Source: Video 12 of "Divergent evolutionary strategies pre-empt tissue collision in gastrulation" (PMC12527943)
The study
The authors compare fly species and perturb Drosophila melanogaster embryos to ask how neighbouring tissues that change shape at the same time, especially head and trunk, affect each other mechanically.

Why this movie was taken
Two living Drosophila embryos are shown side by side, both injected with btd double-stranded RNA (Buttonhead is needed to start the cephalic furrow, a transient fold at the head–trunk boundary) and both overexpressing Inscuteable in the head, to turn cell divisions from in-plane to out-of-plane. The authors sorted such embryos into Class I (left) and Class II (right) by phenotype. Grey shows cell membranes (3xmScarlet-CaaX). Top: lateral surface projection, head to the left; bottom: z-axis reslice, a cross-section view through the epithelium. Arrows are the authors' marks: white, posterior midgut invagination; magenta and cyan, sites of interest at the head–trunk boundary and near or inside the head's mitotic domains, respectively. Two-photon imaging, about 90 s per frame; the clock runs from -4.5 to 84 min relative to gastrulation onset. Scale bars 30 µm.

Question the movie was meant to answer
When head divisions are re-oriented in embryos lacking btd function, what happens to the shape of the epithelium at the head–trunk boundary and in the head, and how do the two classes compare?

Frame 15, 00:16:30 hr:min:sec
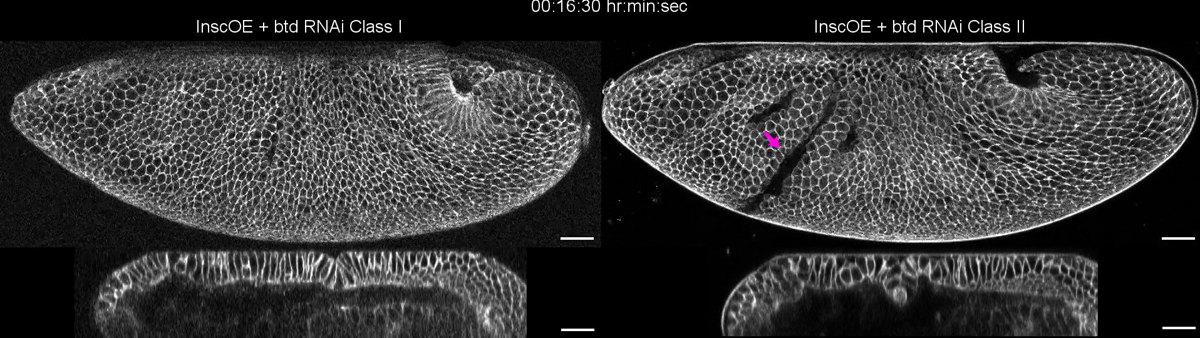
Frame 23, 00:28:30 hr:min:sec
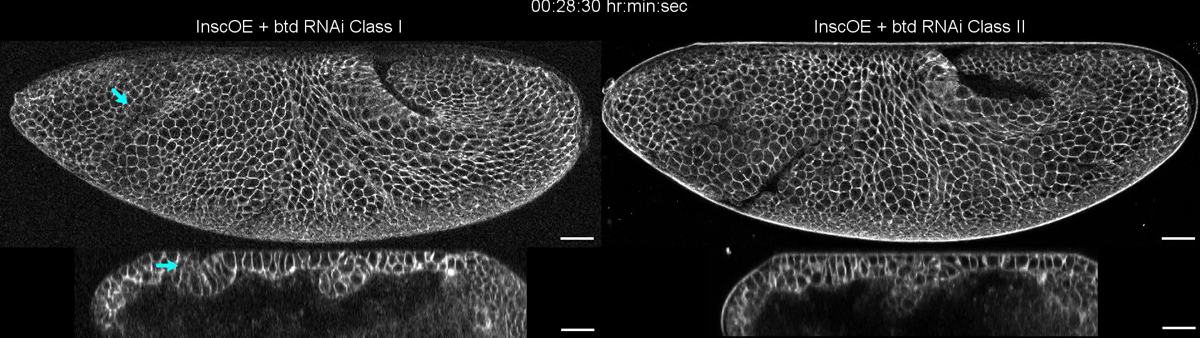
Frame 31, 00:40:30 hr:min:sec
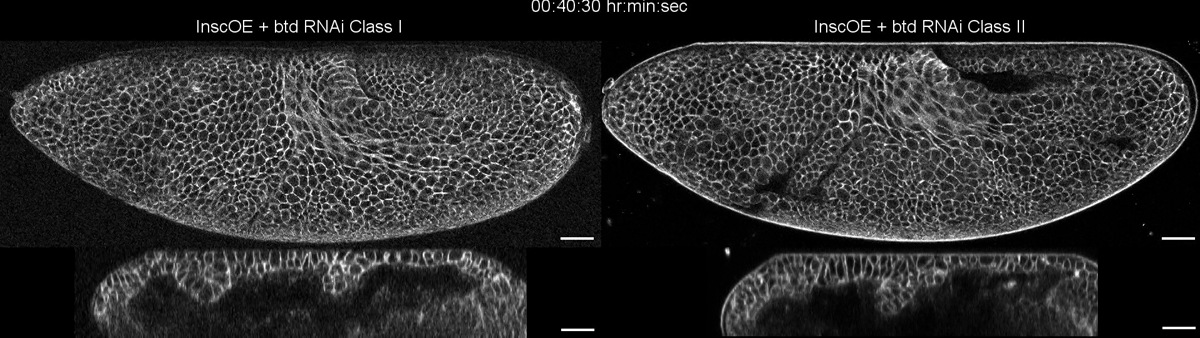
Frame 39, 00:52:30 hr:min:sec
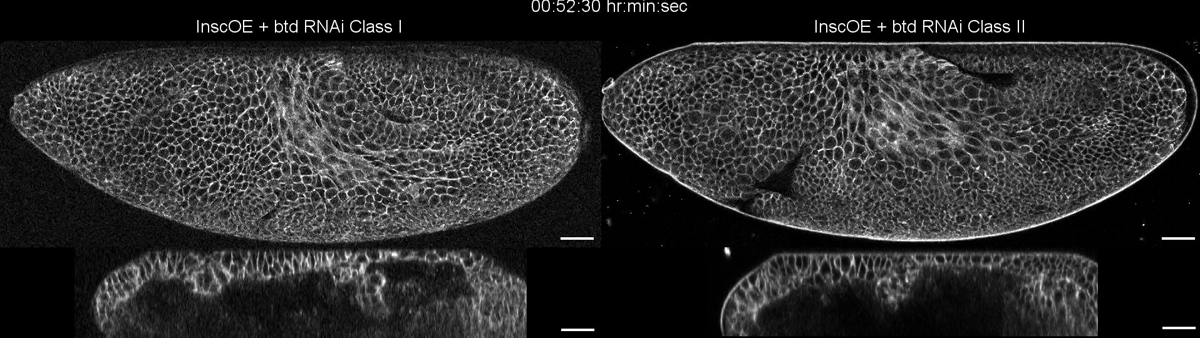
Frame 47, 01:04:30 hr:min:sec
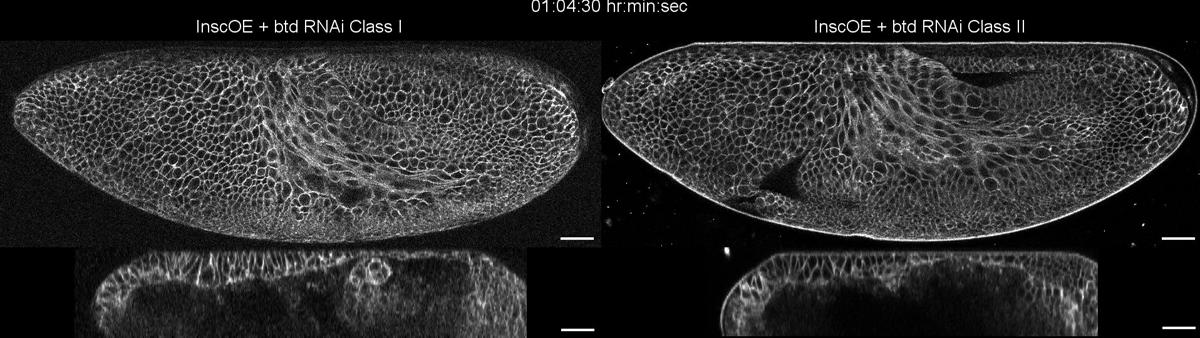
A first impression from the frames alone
The cleft closes at the surface while the fold beneath stays deep for tens of minutes. Seen: the long cleft is open at 15–19.5 min and shrinks to a ventral remnant by about 28–33 min, while the reslice keeps a thickened, several-cell-deep bulge that flattens only around 60–75 min. The surface then opens again by about 40 min. Inference: apical closure and true unfolding are separate processes. A sealed fold may store tissue, so surface opening is a poor readout of remaining load. The reslice is a single level, so the bulge and the closed stretch of cleft may not be exactly the same cells.

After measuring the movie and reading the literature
Surface slit width does not track fold depth
In one of one Class II embryo, the buckle at the head–trunk boundary stays about 55–60 µm deep for some 35 minutes while the surface slit shrinks and then reopens, but the cross-section never shows an open slit, so the movie cannot show one fold sealing over and unfolding later.

The key test, following the same cells at the surface and in section, could not be made: registration of the two views failed in 3 of 3 attempts. A second test, for an open mouth in the section, came out against a fold that seals over. Everything below concerns 1 of 1 Class II embryo.

When the cephalic furrow is missing, expanding head and trunk push together and the epithelium buckles. The first reader saw the surface cleft close while the bulge beneath stayed deep, and inferred that closure and unfolding are separate processes.

Both time courses are real. The slit falls from 761 µm² at 16.5 min to 193 at 28.5, then rises to 643 at 43.5 and about 830 after 60 min (second threshold). The bulge reaches 58 µm at 19.5 min, stays at 54–62 until 52.5 and is back to 40 by 58.5. During the plateau the two are unrelated, so in this embryo the slit is a poor guide to depth.

The further step does not follow. If the section cut a cleft that opened and sealed, it should show an open mouth early on. In 25 of 25 sampled frames no gap exceeds 5 µm just below the top. The likeliest reading is that the section passes through a stretch that was closed from the start. Against this, the surface along the line copied from Fig. 6e opens to 10–13 µm, closes, and opens again; if that line is exact, the two renderings disagree for technical reasons. I had no control for gap detection in the section, and hold this reading at 0.6.

A deep fold beneath a filled surface also appears in 2 of 2 other paired data sets: furrow and optogenetic buckle in Video 4, and btd RNAi in Videos 5 and 6. Neither shows closing followed by reopening. In surface-only Video 3, eve1KO and btdAX clefts stay open. Class I has a nearly closed many-cell mass too, so inner daughters may contribute.

The paper already plots depth and persistence (Class II median about 48 min, 6 embryos; Fig. 6f,g), though it labels 24 min as maximum depth where my vertical measure peaks at 40.5. The companion paper describes loose, variable clefts. What remains new is a description of the slit in one embryo. Stored tissue, load and active closure are untested.

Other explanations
1. True sealing over a persistent fold in the same cells (first reader). FOR: along the estimated line the surface goes from 10–13 µm open to 0–1 while depth stays near 57 µm. AGAINST: the reslice shows no opening to seal. About 0.15.
2. The late bulge is mainly inner daughters of re-oriented divisions or cells that left the sheet. FOR: round cells fill it from the start; Class I, scored as without head–trunk buckling, has a many-cell mass of 44–48 µm against a flank of 21–36 at 16.5–46.5 min under a nearly closed surface, position relative to the boundary not established. AGAINST: similar bulges without Inscuteable; this one flattens. About 0.1 as main cause.
3. The two renderings differ near the surface (height map dipping into the cleft, or blur in the reslice), so the mismatch is technical. FOR: nearly single-plane projection, no gap-detection control. AGAINST: slit edges are sharp, lined by cells and change smoothly, which argues that the slit itself is real. About 0.15.

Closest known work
PMC12527943 (source; opened in passages) is nearest: it reports depth and persistence of Class II buckles in 6 embryos and states that the cephalic furrow persists about 90 min before retraction. Left as new: only the descriptive time course of the surface slit in one embryo (shrinking to 28.5 min, reopening from about 40 min).
PMC12527948 (companion; opened in passages): ectopic folds in btd and eve mutants have a loose, asymmetric cleft, vary in position, and fold and unfold faster than the furrow; btd mutant depth 52.5 ± 12.1 µm; mentions the older proposal of temporary tissue storage. No Inscuteable; no comparison of mouth width with depth in the passages read.
PMC8896829 (search result only, not opened): ventral furrow folding proceeds without actomyosin contractility after a transitional state; a different fold.

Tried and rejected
Registration of reslice to surface: wrong rows in checks, near-surface rows; no position accepted. Basal-depth script in a check started below the apex and was discarded. The outline script on Video 4 fluctuated on the curved epithelium (opto 61–95 px without a smooth course), so Video 4 is judged by eye. A check crashed; replaced by a check. In a check a large background component outside the embryo was ignored; a check used a tighter region. No gap-detection control was made for a check, and no calls remain for one.

